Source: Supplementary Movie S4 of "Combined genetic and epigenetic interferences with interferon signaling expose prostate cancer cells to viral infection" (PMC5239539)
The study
The authors use LNCaP human prostate cancer cells and two RNA viruses to ask how interferon signalling and epigenetic silencing relate to viral infection.

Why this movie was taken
It belongs to a set filmed under identical settings, with or without drugs that modify epigenetic marks and with or without interferon alpha (IFNα). If S4, cells received RG108 (a DNA methyltransferase inhibitor, 200 µM) for 24 h and IFNα (200 U/ml) for 4 h before infection, and both during filming. The virus is human metapneumovirus carrying a GFP gene (hMPV-GFP, 0.5 m.o.i.), not lytic in these conditions. Green fluorescence, reporting infected cells expressing GFP, is overlaid on grey phase contrast. Single panel, 10x objective, one frame per 10 min; printed clock 00:00:00 to 25:10:00 (read as h:min:s). Scale bar 100 µm (printed "100 um").

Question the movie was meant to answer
Under this treatment, does GFP signal appear in the cells, when, in how many, and how does it change over time?

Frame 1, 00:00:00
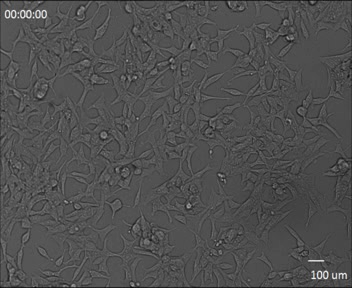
LNCaP cells are prostate cancer epithelial cells that attach loosely and grow as spindle-shaped or branched cells. Here they form an open network with bare gaps and a few piled-up clusters. Human metapneumovirus fuses with such a cell and releases its negative-strand RNA genome, which the viral polymerase transcribes in the cytoplasm. GFP therefore reports viral gene expression, not mere virus attachment.

Normally IFNα acts through its receptor, JAK1 and TYK2, and STAT1/STAT2 to switch on antiviral genes that block this step. Other work found that LNCaP cells respond poorly to interferon because both JAK1 alleles carry inactivating mutations and JAK1 and many interferon-stimulated genes are also epigenetically silenced (PMC5797546). If this is the RG108 plus IFNα movie, it asks whether inhibiting DNA methyltransferase frees enough of the silenced pathway to restrain the virus; it would not be expected to repair mutant JAK1. Demethylation by this route usually requires DNA replication, so 24 h of drug may free only some cells.

At clock zero no cell shows detectable GFP, as expected before viral RNA and folded GFP accumulate; this cannot yet distinguish protection from the normal lag. Most cells are spread, with long processes touching neighbours, so the culture looks largely viable. The scattered round, refractile cells could be dividing, loosely attached or dying, and a single frame cannot separate these. The printed scale would make them about 50 µm wide, too large for LNCaP at 10x, so rounded-cell widths are the safer ruler.

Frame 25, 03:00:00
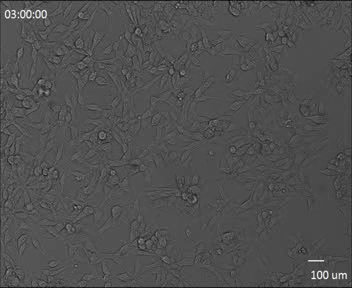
The cells remain in the silent phase of infection, or uninfected: no GFP is detectable in any of them at 3 h. hMPV must enter, transcribe its genome and let GFP fold and accumulate, which in other cell lines usually takes many hours, so this absence still says nothing about interferon protection.

Meanwhile the culture is active. Cells shift and regroup, and near the lower left edge one cell is round by 20 min, and by 80 min a pair of smaller round cells sits there, most likely a division. Some cells therefore still seem to cycle, which replication-dependent demethylation would require. Another round cell, left of centre, stays round for all 3 h, longer than typical mitosis, so it is more likely loosely attached, arrested or unhealthy. A lobed, refractile cell near the centre is no longer distinct after about 2 h; it probably was dying and detached. Contrast fades, so fainter processes and seemingly wider gaps do not establish retraction or cell loss.

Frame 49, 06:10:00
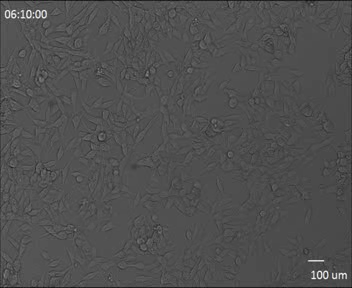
The culture has still not reached detectable viral gene expression: no cell shows GFP at 6 h 10 min. If hMPV has entered, its transcripts and GFP protein may still be below detection, so this silence does not yet favour interferon protection over the ordinary lag.

The cells remain mobile and mostly spread, rearranging their contacts rather than rounding up together, so there is no sign of widespread drug or viral toxicity. Isolated cells do die, with the look of apoptosis. In the lower left, a cell that is whole at 4 h has broken into a cluster of refractile granules by 4 h 20 min. Below the centre, where the fan of long processes loosens from about 4 h, the refractile round cell breaks into bright granules at about 5 h 20 min and is no longer distinct by 5 h 40 min, so fragmentation fits better than spreading. In the upper left, one cell turns granular and knobbly by 4 h and remains so, probably apoptotic blebbing.

The cell left of centre has now stayed round for over 6 h, strengthening the case against normal mitosis. These losses come without detectable GFP, so they cannot be attributed to virus rather than to drug or background death.

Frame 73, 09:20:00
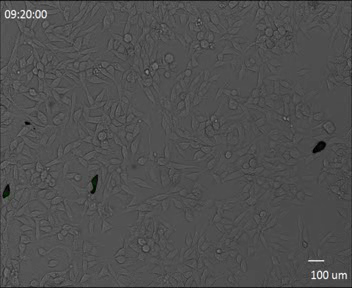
The first infected cells have crossed into detectable viral gene expression, so hMPV has entered them and its polymerase is transcribing the GFP gene despite any treatment. GFP first registers in one cell in the lower left at about 7 h 10 min, then in a second at the left edge by 7 h 30 min, a third at the far right at about 8 h 30 min, and a fourth in the upper left as a speck at 9 h that widens by 9 h 20 min. They first look black, probably because weak GFP replaces the phase image in the overlay; the first two then brighten, consistent with accumulating GFP.

These cells are far apart, which suggests independent infections by the inoculum rather than cell-to-cell spread. The first cell elongates and shifts position while brightening, so infection is not visibly killing it. Only about four of hundreds of cells are positive; staggered onset could reflect different entry times or uneven antiviral defences, and it is too early to credit interferon.

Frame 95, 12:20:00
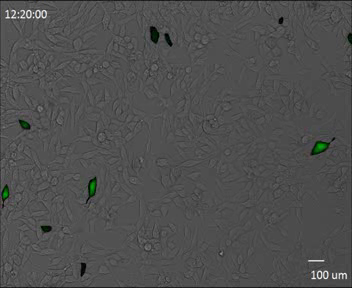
HMPV gene expression is now starting in more cells and rising within those already infected. About ten cells are GFP-positive, against four at 9 h 20 min: one at the right edge registers by 9 h 50 min, two in the lower left by 10 h 20 min, an adjacent pair near the top by 11 h 20 min, and one in the upper right by 12 h 20 min. The earliest cells brighten steadily, so treatment has not stopped viral transcription once established.

Neighbours of the brightest cells stay negative, which still favours inoculum infections with different lags over local spread. The pair at the top has no earlier positive neighbour; they may be sister cells or separate infections. Infected cells stay spread, and the one at the far right changes shape and shows a process, so they look viable.

At 0.5 m.o.i., about 40% of cells could be infected if every infectious unit succeeded. Only a few percent are positive so far, perhaps through interferon restriction, poor permissiveness or later onset; an untreated movie is needed to decide.

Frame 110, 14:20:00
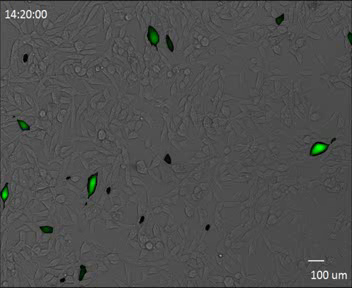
Viral gene expression is becoming detectable faster: about seven more cells cross the threshold in 2 h, raising the total from about ten to about 17. A central cell registers by 13 h, three or four scattered cells by 13 h 40 min, and the rest by 14 h 20 min. Each begins as a small spot that widens, probably because GFP passes detection first in the thick cell body, not because the cell grows.

Two new positives lie within two to three rounded-cell widths of the bright lower-left cell, so its surroundings are no longer negative. Spread is possible, but they appear only about 6 h after that cell's first GFP, less than the 7 h the earliest infection needed. With the others far apart, slow inoculum infections remain likelier.

Established infections keep brightening, and the cells stay spread. The larger cell of the top pair gains GFP faster, showing unequal viral output. Any interferon defence is therefore incomplete, and accelerating onset fits delay better than a block, though only an untreated control could show that.

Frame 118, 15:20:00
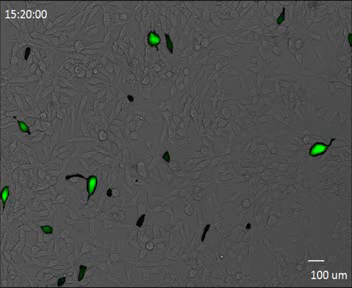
Viral gene expression keeps starting in scattered cells. GFP becomes detectable in one upper-left-centre cell by 14 h 40 min, another at lower right by 15 h, and probably a faint third left of centre by 15 h 20 min, bringing the total to about 20. The central cell now shows measurable GFP, so cells with late onset are also building up viral product.

The larger cell of the top pair shortens and rounds within about 20 min while its GFP brightens abruptly. Rounding probably thickens the cell and concentrates GFP in projection, rather than viral synthesis suddenly surging; it could be entering mitosis, retracting or beginning to die.

Beside the bright lower-left cell, the earlier spot extends into a strand that reaches it. The strand began as a separate spot two to three rounded-cell widths away and grew toward the bright cell, which fits an elongated infected neighbour better than the bright cell's own process, though both remain possible. hMPV can spread through intercellular extensions in bronchial cells (PMC5040343), but contact alone does not show transfer here.

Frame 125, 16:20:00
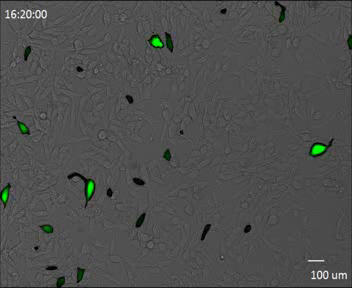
HMPV gene expression keeps switching on across the culture: about five more cells become GFP-positive in this hour, bringing the total to about 25, or 24 if the lower-left strand belongs to its bright neighbour. Two register by 15 h 40 min, at the top and in the upper-left cluster, two in the lower left by 16 h, and a faint one above centre is clear by 16 h 20 min. In the cluster, GFP appears inside an already rounded cell, supporting the idea that thick cell bodies cross detection first.

The two lower-left newcomers lie within about three rounded-cell widths of older infections, so local spread is possible, but the other three are more isolated and still fit delayed inoculum infections.

The larger cell of the top pair stays compact for the whole hour and does not respread. By 16 h 20 min it has a pointed corner and a blunt lobe on the side facing its partner, with no visible daughters. That gives no support for completed division, while retraction with a new protrusion, or an early stage of dying, both remain possible. Any interferon response is still not halting new viral expression.

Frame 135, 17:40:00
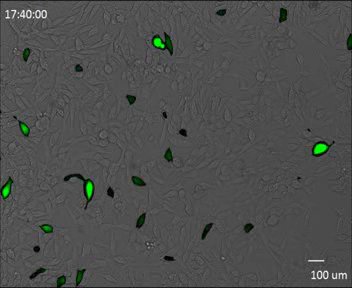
HMPV gene expression is still recruiting cells while earlier infections mature. Two cells cross detection by 17 h, one above centre and one below it, a third near the right side by 17 h 20 min and a fourth beside the bright far-right cell by 17 h 40 min, for about 28 positives. Several cells that had barely passed threshold now hold measurable GFP, so transcription continues after onset.

The last two newcomers lie roughly three to four and a half rounded-cell widths from the far-right cell, about 9 h after its first GFP. That exceeds the 7 h minimum lag, so local spread is now possible, but delayed inoculum infection remains equally plausible.

The larger top cell stays compact while the lobe facing its partner lengthens, and the two cells come into contact by about 17 h 20 min. A protrusion that makes contact fits this steady extension better than a fleeting bleb. Below centre, a GFP-negative round cell breaks into refractile blebs by 17 h, probably apoptosis, without detectable viral expression. Most infected cells remain spread, consistent with a non-lytic infection.

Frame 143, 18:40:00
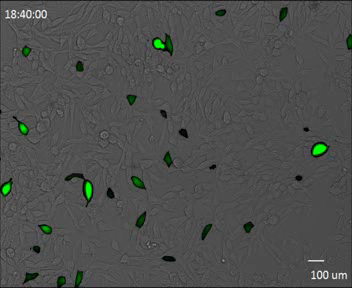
Viral gene expression is now mainly building up in cells already infected, with little new recruitment: one cell, right of centre, crosses detection by 18 h 20 min, for about 30 positives. It lies nearly six rounded-cell widths from the nearest GFP-positive cells, the older of which lit up less than 6 h earlier, so a late inoculum infection fits better than local spread. Cells near the top and in the upper left brighten, and the two newcomers beside the far-right cell widen as GFP accumulates. One slow hour does not show that interferon is gaining control.

The far-right cell withdraws its process by about 18 h 20 min, while the larger top cell stays compact and two-lobed without separating, so neither shows clear death or completed division. The lower-left strand is as broad as a cell body yet far dimmer than the cell it touches, making a separate infected neighbour likelier.

In the upper right, a GFP-negative round cell constricts at 18 h 30 min and is two smaller round cells by 18 h 40 min, a division by its appearance, so some uninfected-looking cells still cycle.

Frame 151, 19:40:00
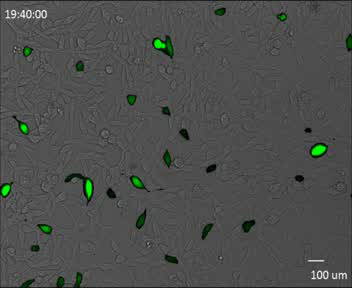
Viral gene expression is still building in infected cells, while recruitment has nearly stopped: the total stays at about 30, with only a possible new speck at the right edge. Four recent positives, one above centre, one near the centre, one below it and one in the lower left, now show measurable GFP, so hMPV keeps producing its transcripts and protein in late-onset cells. Two slow hours could mean that few inoculum infections remain to appear, that spread is restricted, or both; interferon's share needs the untreated control.

The upper-right infected cell changes from elongated to small and knobbly between about 19:10 and 19:40 while its GFP brightens, probably because retraction concentrates the protein. Mitotic rounding or early death could also explain it. Left of centre, an infected cell shows a thin, interrupted strand reaching two to three rounded-cell widths from its tip, either a growing process or an existing one filling with detectable GFP. Most other infected cells stay spread, still consistent with non-lytic infection.

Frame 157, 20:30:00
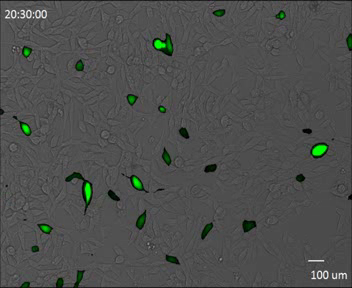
The first clear loss of an infected cell occurs here: the bright cell at the left edge, GFP-positive since about 7 h 40 min, loses its pointed tip and becomes compact and knobbly by 20:20, then its signal is gone at 20:30. Blebbing followed by detachment or membrane rupture, which would release soluble GFP, fits best; it had not been drifting out of view. Virus, drug or background death could each be responsible, and one loss does not make the infection lytic.

The infected cell above centre also shrinks from angular to small and rounded while brightening, probably by retraction, although mitotic rounding or early death is possible.

Recruitment continues slowly: the right-edge speck widens into a likely positive and another appears at the left edge, keeping the total near 30. Most infected cells remain spread, and the bright lower-left cell extends its tail, so they still look viable. Ongoing GFP accumulation shows that any interferon defence remains incomplete.

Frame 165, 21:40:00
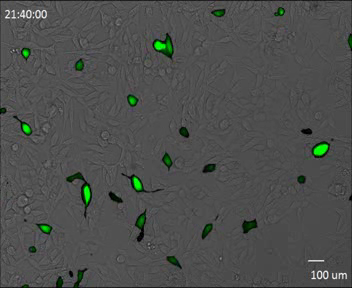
A second infected cell is lost. The one above centre that had shrunk and brightened by 20:30 is still present at 20:40, but its GFP is gone by 21:00. Retraction followed by abrupt signal loss, as at the left edge, makes early death likelier than mitosis; detachment or membrane rupture would remove the GFP. The retracted upper-right cell persists with a small side lobe, possibly a bleb. Two losses still do not separate viral killing from drug or background death.

Viral expression meanwhile continues: the left-edge newcomer now shows measurable GFP, and a small new positive appears in the lower left by 21:20, keeping the total near 30. Below centre, a separate spot appears under an infected cell by 21:20 and joins it by 21:40, either a newly infected neighbour or part of its process. The interrupted strand left of centre becomes continuous between segments already in place, favouring GFP filling an existing process over growth.

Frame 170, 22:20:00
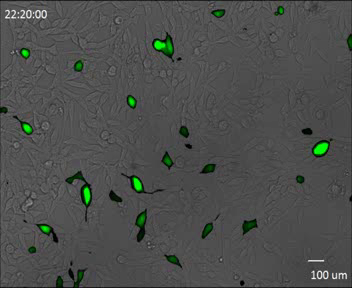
Viral gene expression is recruiting cells again, several of them beside older infections. A spot appears near the smaller cell of the top pair and another below a central infected cell by 22:00, both wider by 22:20. An elongated patch then appears against a lower-left infected cell by 22:20, and a separate spot near the bottom edge. The first lies about two rounded-cell widths from the top pair, positive for 11 h, longer than the 7 h minimum lag, so local spread is plausible there. The second is closer to a cell positive for only about 6 h, although an older infection, lit for over 9 h, lies less than three widths away, so spread is less certain. TMPRSS2, a prostate protease, can activate hMPV in culture (PMC4574978), so LNCaP cells could in principle support spread. The lower-left patch could instead be the infected cell's own process.

Below centre, the lower body broadens and gains measurable GFP behind a narrow waist, favouring an infected neighbour over a process. One lower-left infected cell has migrated steadily to the bottom edge and leaves view by 22:20, which is not a death. The retracted upper-right cell's side lobe now sits behind a narrow neck but stays in contact, so it could be a bleb, while most infected cells stay intact.

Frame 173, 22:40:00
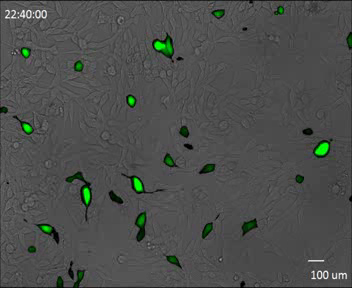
HMPV is still starting expression in new cells, not only filling those already infected. A faint speck at 22:20 between the two infected cells near the upper edge widens into a likely positive, and another spot appears at the top edge by 22:40. Including small and possible positives, the total is now about 35. Both newcomers lie roughly four rounded-cell widths from the nearest GFP-positive cells, so late inoculum infection or virus carried through the medium could explain these two.

Against the lower-left infected cell, the new patch broadens from a strip toward the size of a cell body, making an infected neighbour likelier than a process. Just left of centre, the diamond-shaped infected cell swings its trailing tip toward a round neighbour, so its adhesion and cytoskeleton are still active. No further infected cell is lost, consistent with mostly non-lytic infection.

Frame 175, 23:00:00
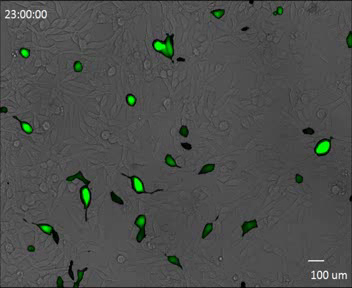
The culture is now consolidating viral expression rather than recruiting: no clear new positive appears in these 20 min, and the total stays near 35. The spots between the two upper infected cells and beside the smaller cell of the top pair lengthen slightly, and the one near the centre widens, as expected if GFP is still climbing past detection in recent infections. One quiet interval says nothing about interferon control.

Below centre, the upper body shortens and rounds while the waist to its partner stays narrow, and the two change shape independently, further supporting two infected cells. At the bottom edge, an infected cell shows a new side tip, either a fresh protrusion or GFP filling an existing one, so it still looks viable.

The retracted upper-right cell still holds its GFP, with its side lobe attached, more than 3 h after shrinking. The two lost cells went dark within about 40 min of retracting, so its membrane is probably intact.

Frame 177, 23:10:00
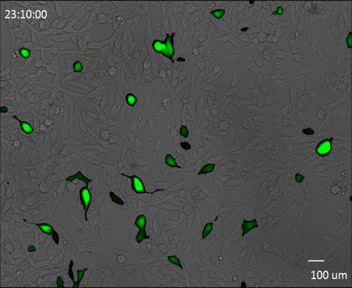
Viral expression holds steady over these 10 min: no isolated cell clearly crosses detection and none loses its GFP, so about 35 remain positive. This is too short to tell whether interferon, scarce remaining virus or the normal lag limits recruitment.

The far-right cell draws out from an oval toward its short process, probably by actin-driven protrusion and shifting adhesion. Below centre, a stub beside the lower body of the pair widens into a dim side patch, which could be the body's own protrusion, GFP rising past detection in a process already present, or a neighbour starting viral expression. The angular cell at lower right keeps its four-cornered outline. The far-right cell remains among the brightest after more than 14 h of detectable GFP, so a heavy viral protein load has not visibly stopped it from changing shape, consistent with non-lytic infection. The retracted upper-right cell also keeps its GFP, supporting an intact membrane.

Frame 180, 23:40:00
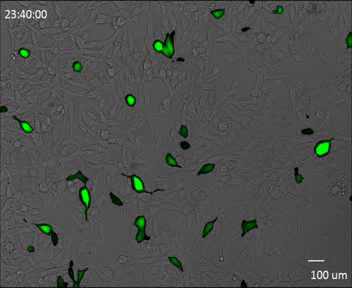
HMPV gene expression is starting beside established infections, which keep their GFP. A dim patch spreads along the upper end of the smaller cell of the top pair from 23:20 to 23:40, outside that cell's brighter body, probably a touching neighbour crossing detection, although the cell's own process is possible. Below centre, the side patch stays dim while the body it touches keeps brightening, which now favours a separate, newly infected neighbour.

Near the brightest far-right cell, a speck appears by 23:20 just above that cell's dim neighbour and persists at 23:40. It is too small to count, and could be a thick cell body crossing detection or a cell fragment. It lies about two rounded-cell widths from the dim neighbour and four to five from the bright cell, so local spread is possible but unproven. The small infected cell below the far-right cell first has a separate speck beside it, which then widens and joins it by 23:40. This order fits GFP filling an existing process, or a newly infected neighbour, better than simple outgrowth from the body.

The larger top cell rounds up and its junction with its partner narrows, while the partner's lower tail shrinks to a speck, probably by retraction. No infected cell is clearly lost, consistent with mostly non-lytic infection; about 35 remain positive, not counting these patches.

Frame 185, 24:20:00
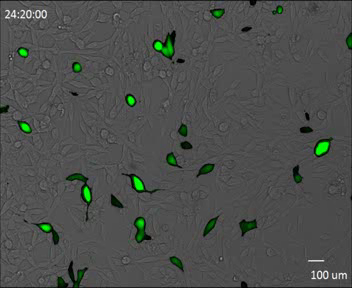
A third infected cell is lost here while hMPV starts expression elsewhere. The small round lower-left cell, GFP-positive since about 15 h 50 min, still holds its signal at 24:00 but is dark by 24:20, after more than 8 h of viral expression. It had already become small and round by about 19:40 and stayed so for more than 4 h, without further shrinking or brightening just before the loss, so a loosely attached cell detaching fits as well as membrane rupture; neither proves viral killing.

In the upper left, a speck at 23:50 widens by 24:20 into a likely positive, three to four rounded-cell widths from the nearest infected cell, so local spread and late inoculum infection both remain possible. The patch on the upper end of the top pair's smaller cell broadens toward a cell body and stays dim, making a newly infected neighbour likelier. The speck above the far-right cell's dim neighbour elongates too, making a newly infected cell likelier than a fragment. The total is about 37.

The lower-left patch now gains measurable GFP, further supporting an infected neighbour. The infected cell near the left edge withdraws its long process but stays a bright, smooth oval, so retraction is clear and death is not.

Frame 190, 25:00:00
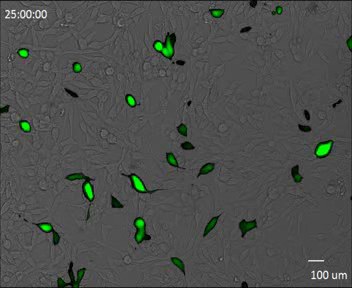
HMPV is still starting gene expression in new cells as the movie nears its end. A speck above the central infected cells is visible by 24:40 and slightly larger by 25:00, and an irregular, two-part patch appears near the right edge by 25:00. They lie roughly three and four rounded-cell widths from the nearest infected cells, so local spread, virus carried in the medium and late inoculum infection all remain possible. The upper-left positive lengthens into a spindle and the spot beside the far-right cell's dim neighbour becomes oval, which favours infected cells over fragments, though shape alone does not settle it. The total is about 40, counting the newcomers.

Below centre, the waist between the two infected bodies has filled with GFP, so the pair now looks continuous. Closer contact or overlap is the simplest reason; cell-cell fusion by the viral fusion protein is possible but no membrane is marked here.

No infected cell is lost. The one near the left edge becomes more compact by 25:00, probably continuing its retraction, while the far-right cell draws its short process into a pointed corner.

GFP is thus in only a small minority of hundreds of cells, yet still recruiting about 18 h after first detection. Any interferon defence is incomplete.

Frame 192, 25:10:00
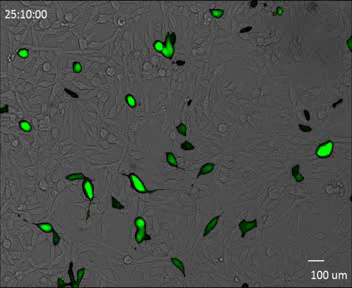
Viral gene expression holds steady over these last 10 min: no cell clearly becomes positive or loses its GFP, leaving about 40 positives. The two-part patch near the right edge and the speck above the central infected cells both persist, favouring real signal, although fragments are not excluded by shape alone.

The far-right cell rounds its lower contour, while the infected oval left of centre loses the visible link to its short side tip, probably through retraction. Both keep their GFP, so neither shows membrane rupture. Neighbouring outlines in the upper right fade with image compression, which is not evidence of cell loss.

Across the movie, hMPV expression appears from about 7 h, reaches a scattered minority and persists in most infected cells, with three clear losses. That fits a mostly non-lytic infection and incomplete protection; this movie alone cannot credit the small positive fraction to RG108 or IFNα.

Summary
LNCaP cells are loosely attached, spindle-shaped prostate cancer cells. hMPV-GFP fuses with them, and its polymerase transcribes the genome in the cytoplasm, so GFP reports viral gene expression. IFNα normally opposes this through JAK-STAT signalling, which in LNCaP is weakened by inactivating JAK1 mutations as well as epigenetic silencing (PMC5797546). No GFP is detectable until about 7 h 10 min, consistent with a lag for entry, transcription and GFP accumulation. Isolated cells then switch on: about 4 by 9 h 20 min, 10 by 12 h 20 min, 17 by 14 h 20 min and 30 by 18 h 40 min. The count stays near 30 until about 21 h 40 min, as slow recruitment roughly balances two losses, then reaches about 40 by 25 h 10 min. Early positives lie far apart, suggesting separate inoculum infections; some later ones touch or neighbour older infections, so local spread is possible. Most infected cells brighten, change shape and persist. GFP disappears from three at about 20:30, 21:00 and 24:20, the last after more than 8 h of expression, and a fourth positive simply migrates out of view. Some GFP-negative cells also fragment, from about 4 h onward, so background death occurs too. Infection is thus mostly non-lytic.

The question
GFP does appear. It is absent at 00:00, first detectable at about 7 h 10 min, present in about 17 cells at 14:20, about 30 at 19:40, about 35 at 23:00 and about 40 at 25:10. These are a small minority of hundreds of cells, and signal rises in most of them. How many is only approximate, because touching cells and specks are ambiguous and dim cells may fall below the display threshold.

The companion movies, identified by file order, give context. At 24:40 separate positive patches number about 33 here, against about 60 with RG108 alone and about 90 with IFNα alone, and they cover about 4% of the field against 11% and 28%. The combination therefore holds less infection than either single treatment, as expected if RG108 frees part of the interferon response. The untreated movie, however, has a similar number of patches (about 39), larger or brighter, covering 8%. With one field each, unequal cell density and visibly different overlay contrast, this supports partial restraint but does not establish it. Protection is clearly incomplete. The printed scale bars also conflict: rounded cells of the same image size would be about 50 µm wide here and 20 µm in the untreated movie, so distances are best read in cell widths.

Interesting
First, some late positives lie against or near cells infected hours earlier, such as the lower-left patch (22:20), the lower body below centre (21:20 to 22:20) and the patch on the top pair (from 23:20). GFP also becomes continuous between the two bodies below centre and across the top pair. This could mean direct spread through contacts or even cell fusion, but delayed inoculum infection and simple overlap remain possible; confidence is low to moderate. Adding neutralising antibody or a fusion inhibitor after entry, a membrane marker, and comparing positive-cell clustering with random placement would test it.

Second, two infected cells retracted and lost GFP within about 40 min, while the retracted upper-right cell kept its GFP beyond 5 h and the third lost cell stayed small and round for over 4 h first. Retraction may therefore precede death without committing a cell to it. The sequence is clear, its cause uncertain; caspase and membrane-integrity dyes, with uninfected controls, could separate these outcomes.

Third, onset ranges from 7 to 25 h and brightness differs between neighbours, including the top pair. Viral dose, entry time or uneven interferon competence could explain this. The variation is clear, its cause a guess; an interferon-response reporter imaged with GFP could test it.

